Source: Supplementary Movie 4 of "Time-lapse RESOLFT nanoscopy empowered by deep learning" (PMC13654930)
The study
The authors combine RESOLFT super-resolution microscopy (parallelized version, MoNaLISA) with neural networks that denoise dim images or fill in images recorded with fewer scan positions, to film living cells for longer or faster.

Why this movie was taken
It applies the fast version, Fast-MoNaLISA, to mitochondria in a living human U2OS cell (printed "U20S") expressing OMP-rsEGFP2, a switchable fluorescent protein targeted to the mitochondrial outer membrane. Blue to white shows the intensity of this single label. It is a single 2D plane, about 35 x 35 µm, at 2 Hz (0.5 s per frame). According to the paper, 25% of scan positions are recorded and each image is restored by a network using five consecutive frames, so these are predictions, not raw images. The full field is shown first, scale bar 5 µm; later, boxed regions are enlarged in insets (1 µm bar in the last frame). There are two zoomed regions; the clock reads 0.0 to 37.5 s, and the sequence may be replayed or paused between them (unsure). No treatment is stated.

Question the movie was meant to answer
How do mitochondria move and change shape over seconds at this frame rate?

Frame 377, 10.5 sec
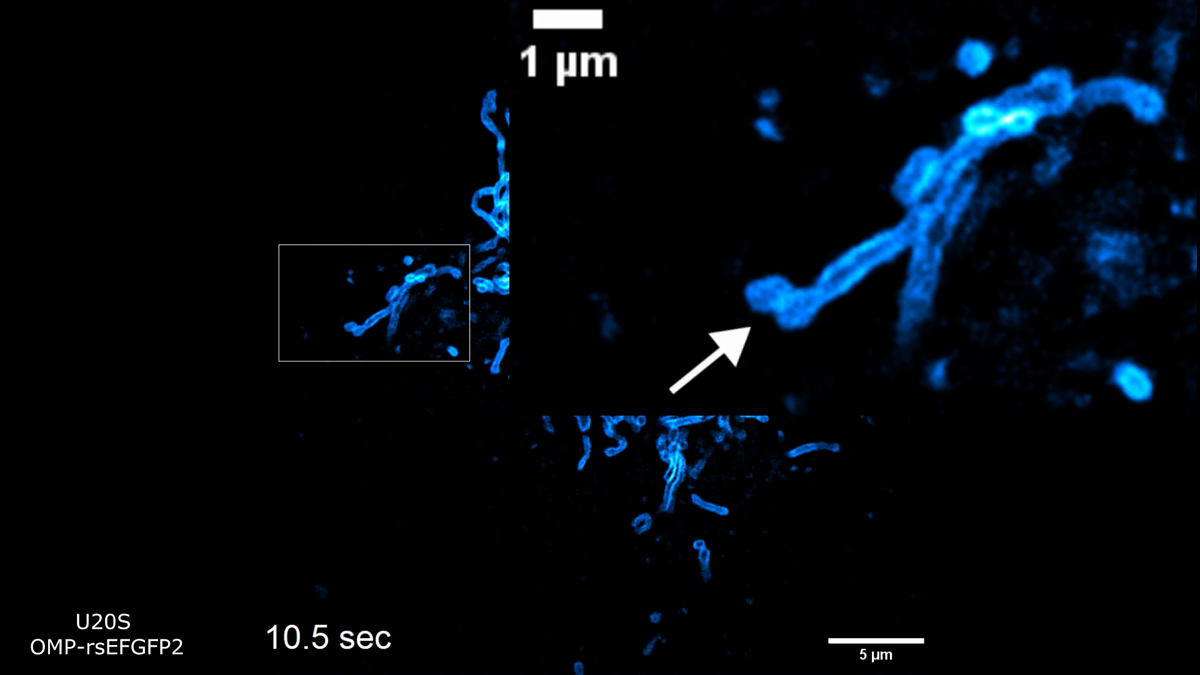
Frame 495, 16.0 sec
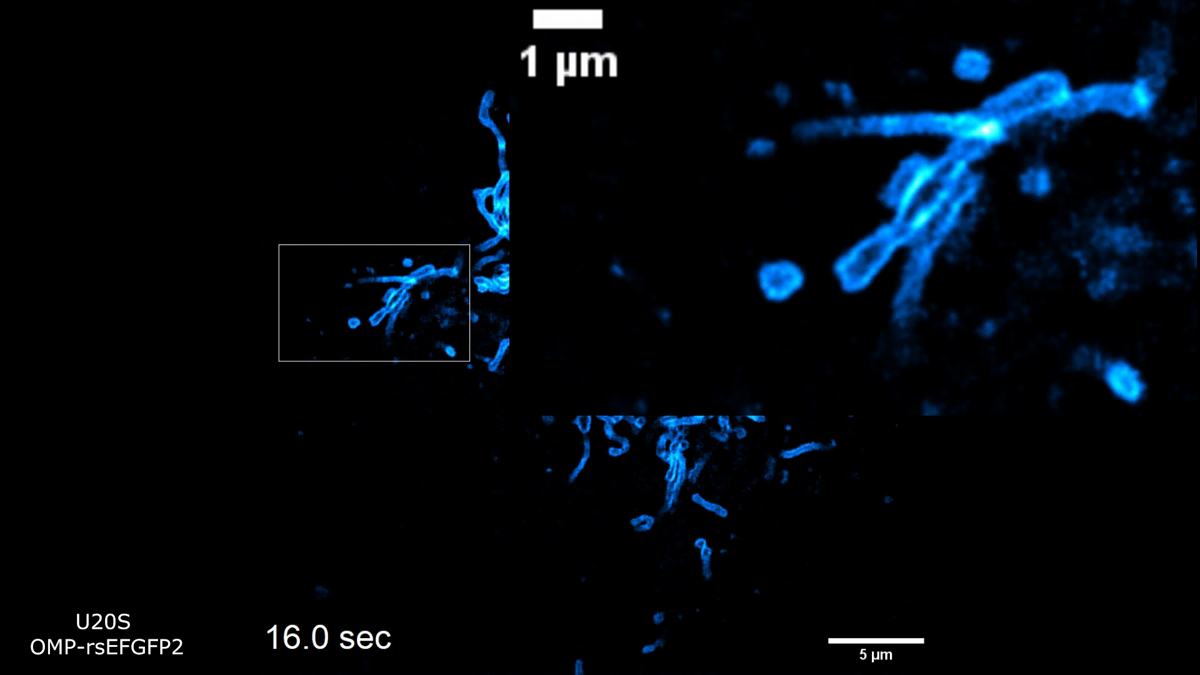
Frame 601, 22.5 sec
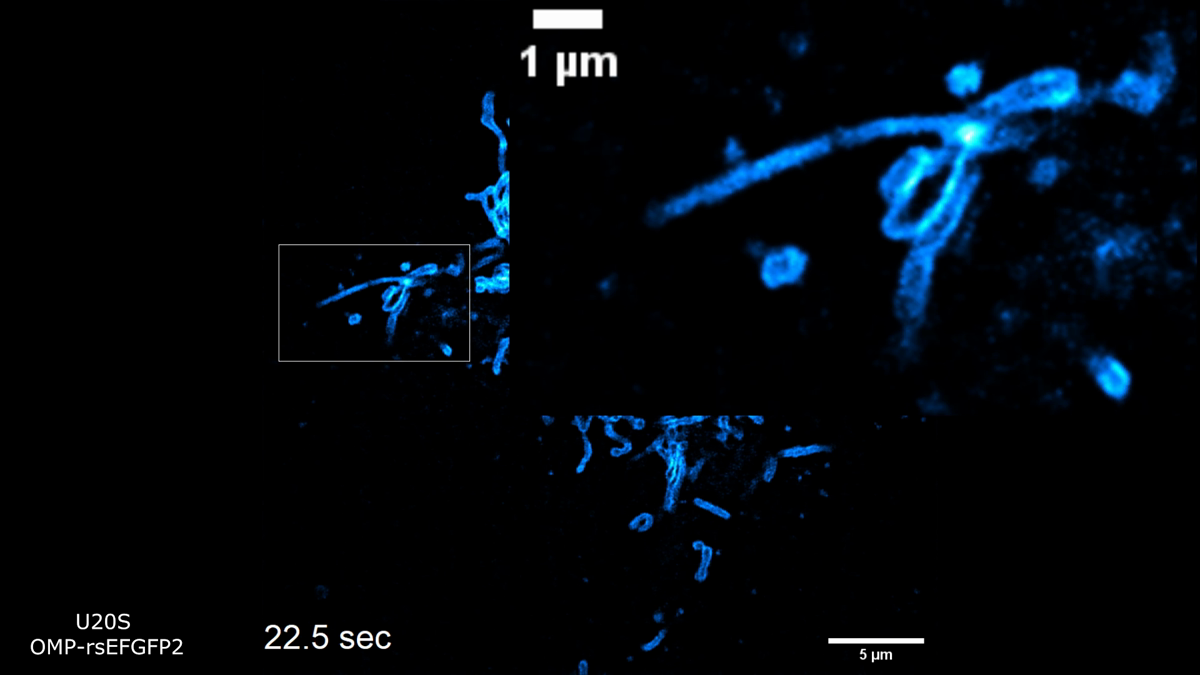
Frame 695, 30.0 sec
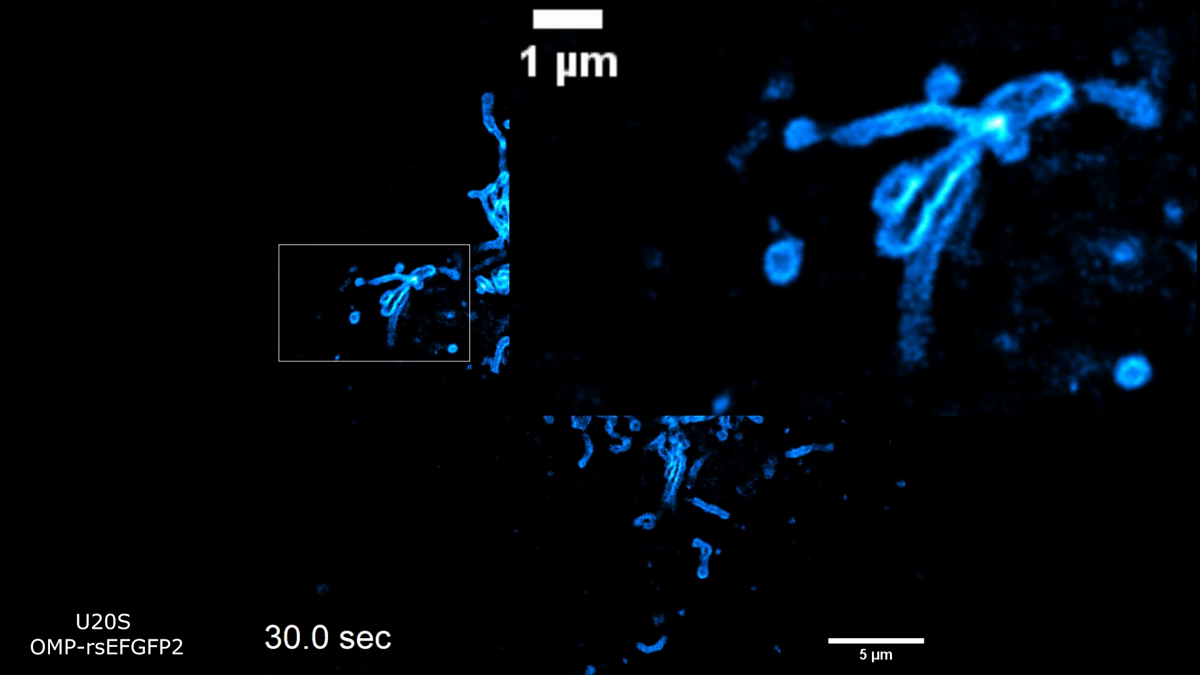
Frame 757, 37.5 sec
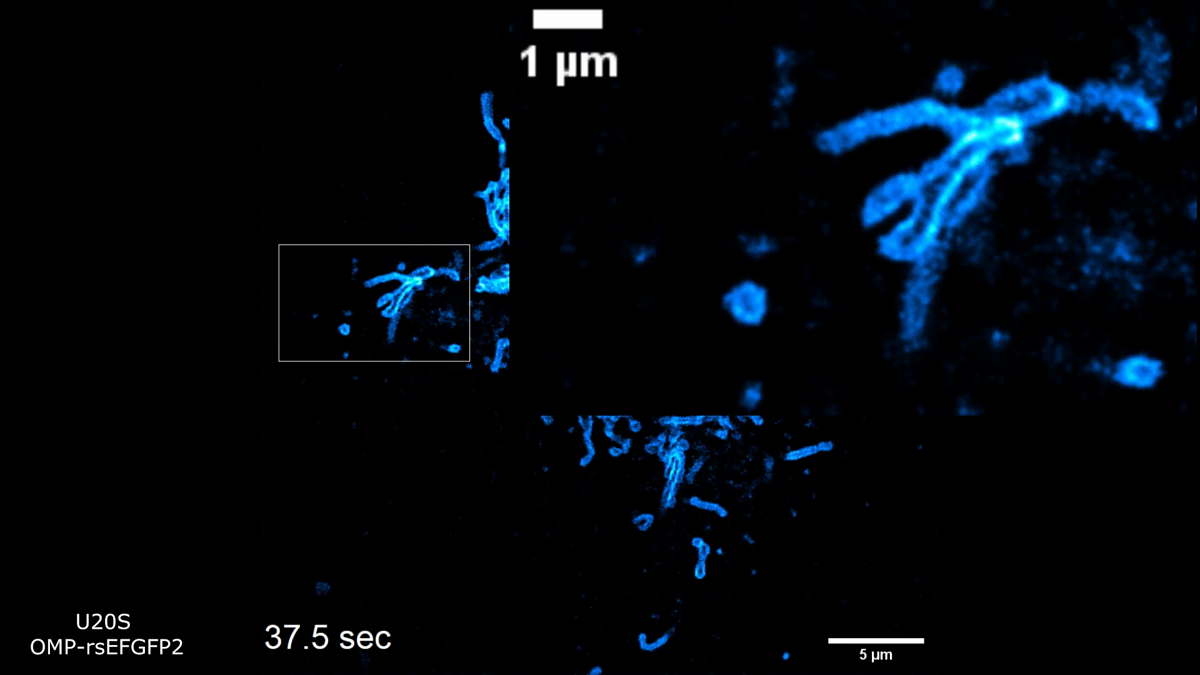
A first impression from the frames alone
The tubule recoils almost entirely beyond a pre-existing weak point, while the inner segment keeps its length. Seen: at 22.5-23.5 s, before the snap-back, the tubule has a dim, narrow spot roughly 2 µm from the crossing (about 1.8-2.1 µm by the inset bar), with about 3 µm of tubule beyond it. After recoil, a narrowing is still about 2.1-2.4 µm from the crossing at 26.0-32.0 s. Over the same time the part beyond it falls to a little over 1 µm at 26.0 s and a bulb of about 0.5 µm at 29.5 s. A uniform elastic tube should shorten along its whole length. Inference: a fixed site, such as an ER wrap, a Drp1 or actin collar, or a microtubule attachment, may split the organelle into mechanically separate compartments. Alternatively, the outer part may already have been a second mitochondrion joined end to end. The notes mention the neck's similar position but not that nearly all the shortening lies beyond it.

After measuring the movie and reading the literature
A mitochondrial tubule snaps back beyond a neck
In one event in one living human cell, a thin mitochondrial tubule snapped back almost only beyond a narrow point that stayed in place, while the part before that point thickened; what holds the point, and whether membrane moved through it, is untested.

This is one recoil of one tubule in one cell, in network-restored images. The tests that would show membrane crossing the neck either failed or could not be run: texture on the inner part does not move inward, and a second intensity step near x=884 px is as still as the neck at most sampled times. Raw frames, depth and other labels are not available.

The observation itself holds. The tubule leaves a bright crossing, meets a dim dot from about 15 s, and stretches until 24.5 s. At 25.0 s a faint thread joins its tip to another dot; at 25.5 s the tip has jumped back about 1.4 µm. A dim spot 2 µm from the crossing was present at 22-25 s. Beyond it the tubule goes from 3.68 µm at 24.5 s to 1.39 at 26.5 s and 0.85 at 28.0 s. The inner part does not shorten: it goes from 1.99 to 2.66 µm (25.0 to 28.0 s), partly because the crossing moves. "Keeps its length" is thus amended. The neck shifts by only about 0.15 µm in x throughout, and after recoil is truly narrow, 0.22 µm between 0.36 and 0.39 µm.

The inner part reacts at once. Its signal rises 56%, from 723±31 to 1126±17, by 26.5-30 s, against 10% in the neighbouring mitochondrion. To 27.0 s outer loss matches inner and crossing gain. That argues against fully separate compartments. But the balance fails later (-1119 against +715 by 28.5 s) and during extension (+1551 against -637), and the neighbour's signal also swings. Drainage through the neck is therefore possible, not shown.

The most cautious reading is that the inner stretch is anchored and the free end recoils, the neck marking the boundary. A fixed dip out of focus remains a real rival, because before recoil the spot is dim but hardly narrower. An end-to-end second mitochondrion is less likely: the gap fills at 19-21.5 s and one smooth tubule is left at 36-37 s, though early joining to the dot could have left a weak spot. No scan-period stripe was found.

The paper measures protrusion length and duration and does not describe this in the text read; S15d shows another retraction without a lasting neck by eye. Main Fig. 5 could not be opened. Pulled tubules that retract, and ER at their break points, are known. What remains new is small: recoil limited to one side of an earlier stationary neck, seen once. Movies 1, 3 and 5 give no repeat.

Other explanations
1. Membrane draining inward through a pinch fixed to the surroundings: about 0.2. For: opposite intensity changes to 27 s, neck narrow afterwards, gone by 36-37 s. Against: points (a)-(d) above.

2. Fixed dip out of the focal plane: about 0.2. For: before the recoil the spot is dim but hardly narrower (0.22 vs 0.25 µm); two still features along the tubule are what fixed topography gives; neighbouring mitochondrion's signal also changes. Against: afterwards 0.22 µm between 0.36 and 0.39 µm.

3. Outer part a second mitochondrion, touching or freshly fused end to end: about 0.1. For: at 15-18.5 s it brightens from a separate dot across a dim gap at the same place. Against: gap fills to 0.62-0.75 at 19-21.5 s; ends as one smooth tubule by 36-37 s.

4. Pearling of a slack tube with neck placed by chance: about 0.03; the weak point precedes slackening.

5. Network, scan or compression artefact: about 0.02. No peak at the 625 nm scan period; depth changes over >30 time points. The static steps could still hide a fixed-pattern part; raw frames not available.

Outer part merely tilting out of plane: below 0.02; tip retreats and thickens frame by frame.

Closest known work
Nearest: PMC10998583 (opened, passages). Same: thin tubules pulled from mitochondria (U2OS included) either break or retract to the body; ER tubules cross at the break sites (82.4% in force-induced breaks). Different: no retraction confined to the part beyond a pre-existing neck in the passages read.

PMC7478960 (opened, passages): KIF5B-driven extension and retraction, mostly from ER contacts, with constrictions at contacts; no segment-by-segment recoil in passages read.

PMC10215794 (opened, passages): review; extension, retraction, pulling and lipid flow known.

PMC12778047 (opened, passages): theory of membrane flow blocked by scaffolds leading to scission; the neck here does not end in scission.

PMC13627768 (opened by keyword): pearling review, matches only in its reference list.

Seen only as abstracts, not opened: PMC9725753, PMC11245118, PMC11617631.

Left as new: the 0.5 s record of a recoil limited to one side of an earlier, stationary neck, once.

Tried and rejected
Needed tests that came out against or could not be run: inward texture movement (absent); uniqueness of the still neck (a second still step near x=884); full signal balance (fails after 27 s and in extension); control mitochondrion steady (it is not); raw frames, ER/Drp1/matrix labels and z (not available).

Measurement failures: first tip trace caught a stray dot at 26.0-27.5 s and later, replaced by; neck search failed at 19-21.5 s (shallow) and from 35 s (gone), a check. Background is darker in a column range beginning near x=835, which could contribute a fixed-pattern part but not a depth changing from 0.75 to 0.1. Pattern correlation before/after 0.5-0.6 only. My earlier stronger reading, drainage through a fixed pinch as the main explanation, was lowered.

